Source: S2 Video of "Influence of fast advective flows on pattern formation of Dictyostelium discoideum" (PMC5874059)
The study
The authors let starved Dictyostelium discoideum amoebae (strain AX2-214) settle in a microfluidic channel 2 mm wide, 50 mm long and about 0.1 mm high, and pump buffer through it. The flow carries the secreted signal cAMP downstream while the cells stay attached to the substrate. They compare different flow speeds with numerical simulations.

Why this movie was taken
It is the low-flow experiment, with an imposed flow of 0.5 mm/min. Three rows show the same channel from above: top, original dark-field images; middle, subtracted (images three frames apart) and band-pass filtered images; bottom, local phase extracted from the filtered images (colour scale −π to π). There is no fluorescent marker: contrast reflects cell shape, with light areas in the processed images meaning elongated cells and high cAMP, and dark areas round cells and low cAMP. Images were taken every 20 s; the printed clock (h:mm, probably time since starvation began) runs from 3:38 to 5:50. Scale bar 2 mm. Flow direction is not labelled; in the paper's setup buffer is drawn out at the right.

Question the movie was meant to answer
What signalling pattern, if any, appears in the cell layer under slow flow, and what are its shape, direction and timing?

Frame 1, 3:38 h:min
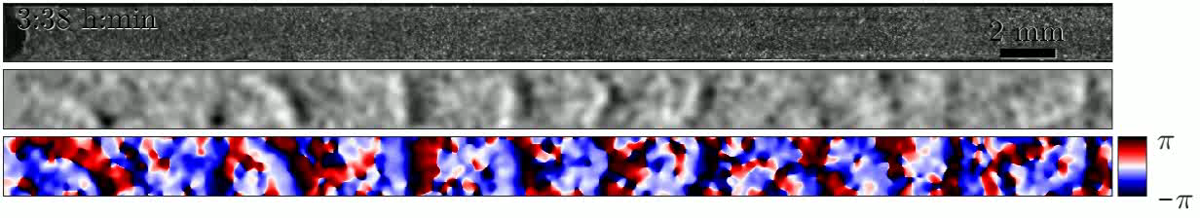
Starved Dictyostelium amoebae signal to one another by relaying cAMP. In work on this organism, cAMP binding to the receptor cAR1 activates adenylyl cyclase, so the cell makes and secretes more cAMP and excites its neighbours. Receptor adaptation then halts production, phosphodiesterase degrades the signal, and the cell recovers until it can respond again, typically every several minutes. On an undisturbed lawn this yields targets or spirals that guide cells toward aggregation centres. Here the cells stay attached while slow buffer flow carries their extracellular cAMP downstream, so the experiment tests how a one-way bias in coupling reshapes the relay.

At 3:38 the cells already signal collectively, but with imperfect coordination. The dark-field layer is a nearly even lawn without visible streams or mounds, so aggregation has not visibly begun. Yet elongated cells form several light bands across much of the channel, roughly 3–4 mm apart in the left and middle stretches and less distinct further right. The enlarged band bows to the right, with rounder, low-cAMP cells just beyond it. The phase map breaks into patches, probably because many cells are still weakly excitable or out of step, though filtering noise contributes. One frame cannot show which way the bands travel.

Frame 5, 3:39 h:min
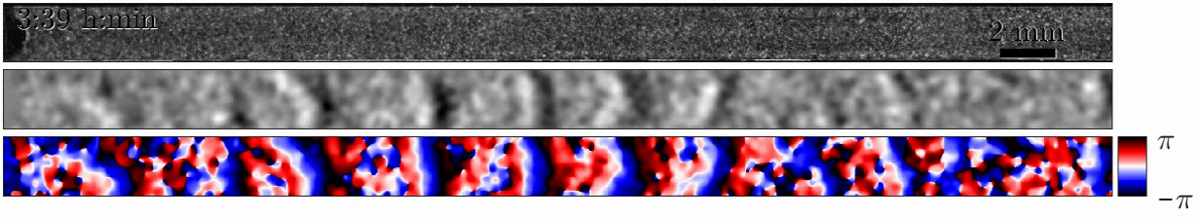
The cells are relaying cAMP as travelling waves, and the direction left open at 3:38 is now clear: the waves run rightward, the paper's downstream direction. The best-formed bands of elongated cells advance roughly 0.7–0.8 mm in about 80 s, near 0.6 mm/min. Crawling amoebae manage only around 10 µm/min and the lawn stays even, so the excitation moves while the cells stay put: each stretch elongates in turn, then relaxes behind the crest.

This speed happens to be close to the imposed 0.5 mm/min, but the match does not make the wave a passive drift. In the paper's movie without flow, the cells' relay alone travels at about 0.35–0.5 mm/min. Flow therefore probably adds to the relay by carrying cAMP onto resting cells ahead, which then amplify it; passive carriage alone should smear and weaken the bands, whereas these remain distinct. Their 3–4 mm spacing implies a period of very roughly 5–7 min, plausible for the cAMP relay cycle.

Phase fronts now align across much of the channel's middle, although filtering at the start of the record may exaggerate the improvement. The right-hand stretch remains patchier, suggesting weaker synchrony there.

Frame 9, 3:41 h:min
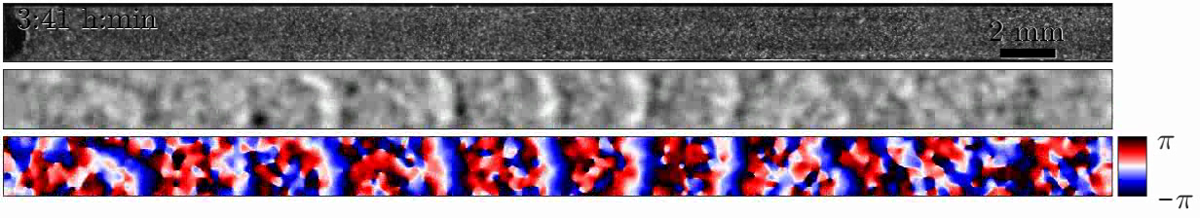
The relay sustains its downstream wave train: five crests across the left-centre and middle each advance about 0.7 mm in roughly 80 s, near 0.5–0.6 mm/min. With crests 3.2–4.3 mm apart, this narrows the estimated period to about 6–8 min. The similar speeds keep the crests in order, which fits cells ahead of each having recovered enough to fire while those behind are still adapted.

The enlarged crest changes from a ragged bow to a smoother, shallower arc, probably because cAMP diffusing sideways excites lagging cells and evens out the front. Fluid slows only close to the side walls of so shallow a channel, so flow alone would not readily bend the whole front.

Between crests the phase map becomes more broken, so its earlier smoothness was probably partly a processing effect; cells there may simply change shape too little to give reliable phase. Downstream, the right-hand bands fade into patches, so a sustained relay is not evident there.

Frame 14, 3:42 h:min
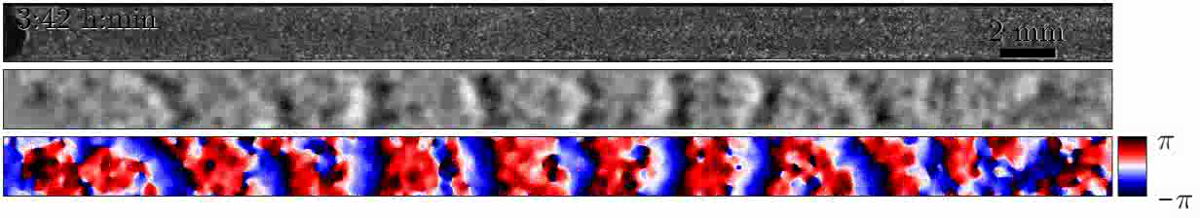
The relay persists as a downstream train and can now be followed further along the channel. The clearest crests advance about 0.8–1.0 mm in roughly 100 s, near 0.5–0.6 mm/min, so the cells still re-excite one another at about the imposed flow speed. The lawn remains even, with no sign of aggregation.

Cells in the right-hand stretch also take part: weak bands and phase fronts now recur there, some 2–3 mm apart, so the earlier fading probably reflected faint shape changes rather than a failed relay. Near the left end, the front is oblique, with cells along one side wall firing before those along the other; cAMP may reach them first, or they may be more excitable.

Dark bands of rounder cells briefly outweigh the light crests, then the crests regain contrast. This happens along the whole channel within about a minute, far faster than a wave could cross it, so subtraction or illumination probably explains this swing and much of the cleaner phase map, not sudden synchronisation.

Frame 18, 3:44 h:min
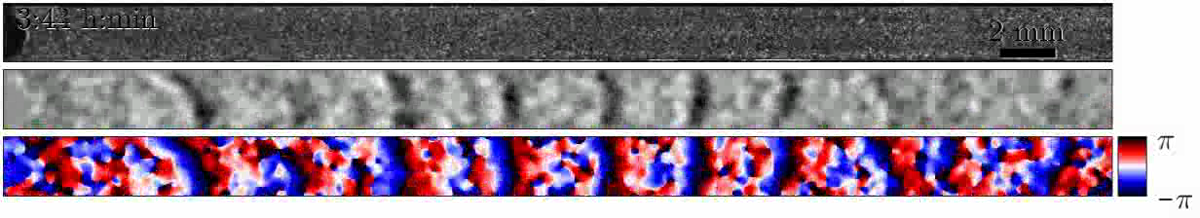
The cells keep relaying the same downstream wave train. Each of the five clearest bands of rounder cells moves on about 0.6–0.9 mm in roughly 80 s, still close to the flow speed, without merging or dropping out. Neighbouring bands sit about 4 mm apart in the left-centre and nearer 3.2 mm further downstream, possibly because waves travel slightly slower there.

The enlarged front, gently arced at 3:42, now runs almost straight from wall to wall, so cells across the channel fire nearly together, consistent with sideways cAMP diffusion. The front near the left end stays oblique: its leading side remains about 1 mm ahead.

Each dark band is only about 0.6 mm wide. That width cannot time the cells' response, because subtracting images a minute apart turns a wave moving at 0.6 mm/min into bands of about this width. Cells between bands probably change too little within that minute to give reliable phase, hence the patchwork. The light crests fade almost simultaneously along the channel, again suggesting processing or illumination rather than weaker signalling.

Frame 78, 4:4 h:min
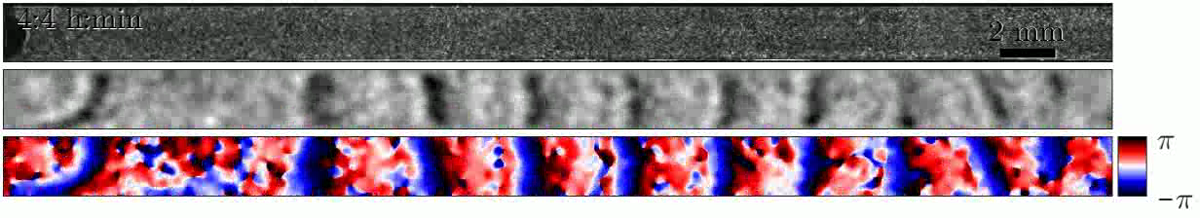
The relay now works as a self-renewing downstream train. Over the last six minutes each well-formed band moved about one spacing (3–4 mm) into the place of the band ahead, giving roughly 0.6 mm/min and a period near 6 min. Spacing has barely changed since 3:44, so the cells' recovery rhythm looks stable. Bands now reach almost to the right end, suggesting that cells there take part more uniformly. The lawn remains even.

Cells near the left end start each new wave differently. At 3:46 a front curls round cells that have already responded. From 3:53 to 3:57 a strip of cells along one wall, several millimetres long, fires first, and the excitation crosses toward the opposite wall at only about 0.36 mm/min. This is slower than the downstream waves, as expected if flow speeds relay only along the channel. By 4:01 the leading end of this oblique wave spans the channel, while its lagging tail dies out along the far wall. A further patch at about 4:00 has become the curved front now seen. The leading wall is opposite to that at 3:44, arguing against permanently more excitable cells along one wall. Modelling elsewhere shows that cAMP-free inflow can trigger periodic waves at an upstream boundary; a local pacemaker is equally possible.

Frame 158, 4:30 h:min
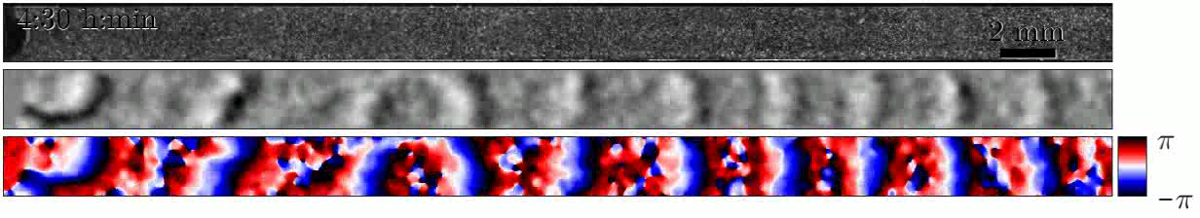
The cells have sustained the relay for another 26 minutes and filled its weakest stretch. At 4:04 an unpatterned gap of about 8 mm lay behind the newest front; bands now follow one another from end to end. Cells near the inlet have fired about every 6.7 min since 4:14, more regularly than before. The lawn is still even, without streams.

New waves still start locally: near 4:27 a small patch of cells responds near the left end, and by 4:30 it has grown into a curved front much like that of 4:04. A persistent trigger there seems likely, whether boundary-driven or pacemaker.

Waves run faster near the source (roughly 0.8 mm/min, 4.5–5 mm apart) than downstream (near 0.6 mm/min, about 3 mm apart), supporting the slowing suspected at 3:44. Phosphodiesterase accumulating downstream might explain this.

In between, fronts break and rejoin. Oblique fronts lag along one wall, and at 4:16 and again by 4:24 a small patch of cells by that wall, 11–13 mm along, fires ahead of the next front and joins its leading end into an arch. Where the arch meets the other wall, its forward arm goes on alone as a nearly straight front. The rear arm lingers by the first wall and seeds the next arch, so cells there respond almost a cycle late.

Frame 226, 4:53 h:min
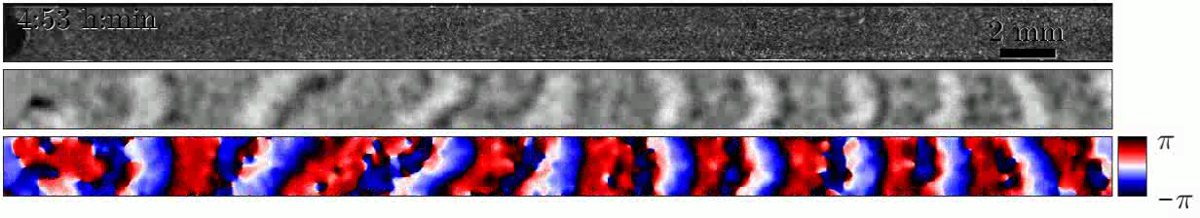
The cells keep the relay going, and the inlet source has just fired by re-entry. At 4:47 a small patch of responding cells by one wall becomes a curved front that reaches both walls within about 3 min. Its tail does not end there: from about 4:49 it creeps back toward the inlet along the opposite wall, at roughly 0.2 mm/min, then swings across the inlet edge. The patch at 4:53 therefore looks like a continuation of that wave, not a new start. Rotating waves are a recognised signalling source in this organism (PMC10027319), so rotation joins a boundary trigger and a pacemaker as a candidate here. Firings remain about 6.7 min apart.

Fronts travel at about 0.85 mm/min near the source and 0.6 mm/min far downstream, and reach the outlet end about every 5.6 min. The shorter interval there fits successive waves travelling slightly faster than those ahead and gaining on them. The broad, pale bands at this moment appear channel-wide at once, so they are probably a recording or processing effect.

The arch seen at 4:30 has gone. Successive fronts now start nearly straight, tilt strongly about 9–16 mm from the inlet with the same wall leading, then partly straighten downstream. Because the tilt recurs at one place, cells there probably differ across the channel in density or excitability, and sideways cAMP diffusion later lets the laggards catch up. The lawn remains even, with no visible streams.

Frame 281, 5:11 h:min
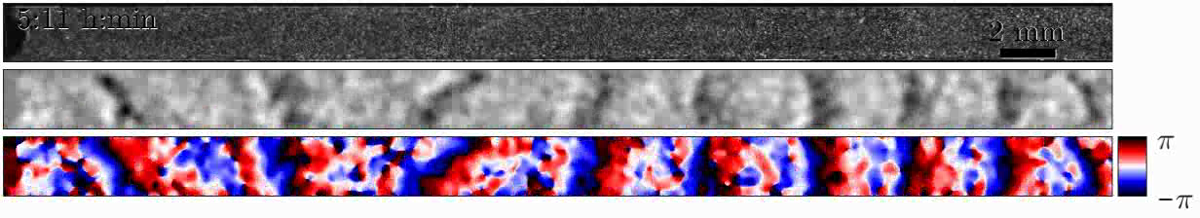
The cells keep relaying cAMP downstream, but the place that fires first near the inlet has shifted. At 5:00 a patch beside the wall that formerly lagged starts the wave; at about 5:08 a patch midway between the walls does so, helped by smaller spots beside it, and within about two minutes a front spans the channel. This wandering argues against one fixed group of pacemaker cells. Firings near the inlet are about 7 min apart, whereas fronts reach the outlet end about every 5.3 min.

Waves travel at about 0.8–1.0 mm/min over the first 20 mm and 0.65 mm/min far downstream. Mid-channel fronts have sped up most, from about 0.65 mm/min around 4:10, so the cells there probably relay more readily as they develop. The first gaps have stretched to about 6 mm, while those near the outlet stay near 3–3.5 mm.

Fronts leave the inlet with the newly leading wall slightly ahead, run nearly straight about 10 mm along, and by about 16 mm have the opposite wall leading by roughly 2 mm. My 4:53 idea of a fixed patch of different cells therefore looks too simple: the wave gains ground along one wall over a longer stretch, probably through denser or more excitable cells there. Farther downstream the fronts partly straighten. The patchier phase accompanies a channel-wide loss of contrast, so it need not mean lost synchrony. No streams are visible.

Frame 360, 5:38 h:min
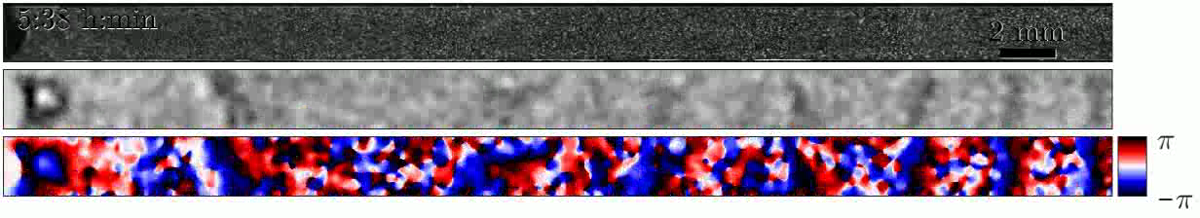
Cells near the inlet again send out a wave from a small patch. It responds at about 5:36, and by 5:38 it has opened into a ring about 1.5 mm across, rounder cells surrounding more elongated ones that have probably already moved to the next phase of the cycle. Similar but less complete rings open at about 5:15 and 5:30, so this is a repeated way of firing. The ring's inlet-side edge moves about 0.4 mm against the flow within a minute. Passive carriage of cAMP cannot do that, but two spots beside the walls fire almost together with the patch and merge with it, so part of this spread may be separate cells reaching threshold. A local pacemaker and a strip of cells primed by cAMP-free inflow both remain possible.

The source fires every 7–8 min, little changed since 5:11. The preceding front, about 4 mm along at 5:32, travels at roughly 0.75 mm/min and is now about 8 mm along; the next, faint front lies some 11 mm further on. No wave has failed: fronts between about 9 and 19 mm now travel near 1.5 mm/min, so they draw apart there.

That is much faster than flow or relay alone. Cells there may be close to firing on their own, so that each needs little cAMP from its neighbours. Their fronts stay faint, probably reflecting weaker or less synchronous shape changes, although filtering exaggerates this at 5:38. Nearer the outlet, bands persist 3.5–4.5 mm apart. No streams are visible.

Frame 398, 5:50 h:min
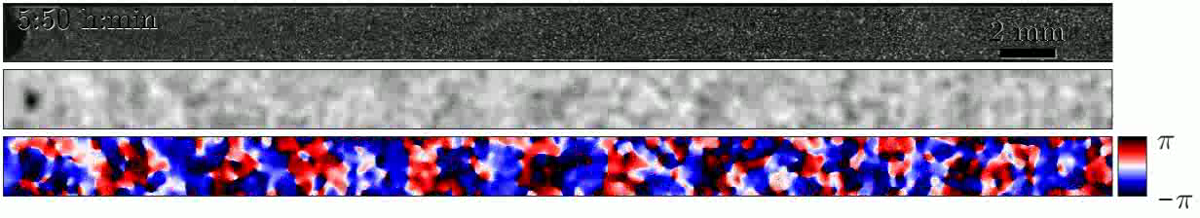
Cells near the inlet still fire about every 7 min. After the 5:38 ring, another front leaves the same area at about 5:44, and by 5:50 a compact new patch of rounder cells responds within about 0.5 mm of the ring's centre. This return to nearly the same place keeps a local pacemaker plausible, without excluding a boundary trigger.

The 5:44 front travels about 5 mm in 5–6 min (roughly 0.9 mm/min), starting ragged and then tilting so that one wall leads. The preceding front, the former ring, was about 8 mm ahead at 5:45 and some 13 mm ahead by 5:50. It left the inlet at a similar pace but crossed the stretch beyond 9 mm at well over 1 mm/min, so the wide gap comes from fast relay there. Cells in that stretch now respond faintly and almost together, which fits cells nearly ready to fire on their own.

Cells nearer the outlet still carry bands 3.4–4 mm apart at 5:48. Contrast then drops channel-wide within a minute, probably through processing, so the relay need not have stopped. The lawn shows no streams.

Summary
Attached, starved amoebae relay cAMP by receiving, amplifying and re-secreting it, then becoming refractory. Flow carries cAMP downstream, and recovered cells there renew the signal. At 3:38 the cells already form ragged bands, which by 3:39 are travelling downstream. Near the inlet, new waves start unevenly at first; one, at 3:53–3:57, crosses from wall to wall. By 4:30 the train fills the channel. Between 4:16 and 4:30 lagging front tails rejoin later fronts as arches, and at 4:49–4:53 a tail turns back along one wall and re-excites the inlet cells. From 5:08 waves start as small patches that open outward, most clearly as the ring at 5:38; another responds at 5:50.

Cells near the inlet fire about every 6.7 min from 4:14 to 4:54 and about every 7.2 min afterwards. The lawn shows no streams or mounds during these 132 minutes. In the paper's no-flow movie, clumps are visible only at about 6:23, so this says little about whether flow delays aggregation.

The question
Slow flow supports a train of downstream-travelling cAMP waves. Fronts span the channel, sometimes straight, often curved or oblique. They leave the inlet every 6.7–7.2 min but reach the outlet end every 6 min early and 5.3 min late. Speeds are about 0.5–0.6 mm/min through most of the channel at first. Later they are 0.8–1.0 near the source, up to 1.5 or more in mid-channel and 0.6–0.8 near the outlet. Spacing runs from about 3 mm near the outlet to 11 mm or more in mid-channel late on.

The movie answers clearly for shape, direction and timing: 3:38–3:42 show the travel, 4:04 and 4:30 the train, and 5:11 the tilt. The paper's other movies help with cause. Without flow, cells form several sources and small spirals, with waves running both ways and colliding, at about 0.35–0.5 mm/min. When a 1 mm/min flow is switched off, waves slow from about 1.1 to about 0.45 mm/min. Flow therefore very probably aligns the waves and speeds them. Even so, one half of the no-flow channel also carries a one-way train, so direction alone is weak evidence. cAMP is inferred from cell shape, and the inlet trigger is unresolved. The patchy phase at 3:38 and 5:50 partly reflects processing, so it does not show that order was absent or lost.

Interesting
1. Cells near the inlet fire repeatedly, but the first cells to fire move from one wall to the other and then to the middle, and one firing is re-entrant. A rotating wave, a local pacemaker and priming by cAMP-free inflow are all plausible. That the site wanders is fairly certain; which cause dominates is not. Adding low cAMP to the inflow, or moving the upstream edge of the lawn, would test whether the source follows the boundary.

2. Waves speed up with time, most in mid-channel, from about 0.65 mm/min near 4:10 to about 1.4 mm/min after 5:30. Without flow they stay slow. Because later waves gain on earlier ones, fronts reach the outlet more often than they leave the inlet. The trend is clear; its cause is a guess. Cells there may become nearly self-oscillating, while phosphodiesterase or residual cAMP accumulating downstream could hold back those near the outlet. Stopping the flow late on would show which mid-channel cells fire unaided, and adding phosphodiesterase inhibitor would test the slowing near the outlet.

3. Fronts tilt repeatedly in mid-channel around 4:53–5:11, although the leading wall differs along the channel and over time. Near the inlet, the wall that fires first sets the early tilt; farther on, uneven cell density or excitability could let one side gain. The tilt is clear; its cause is uncertain. Mapping cell density with a cAMP FRET reporter, and reversing the flow, could separate cell differences from flow effects.

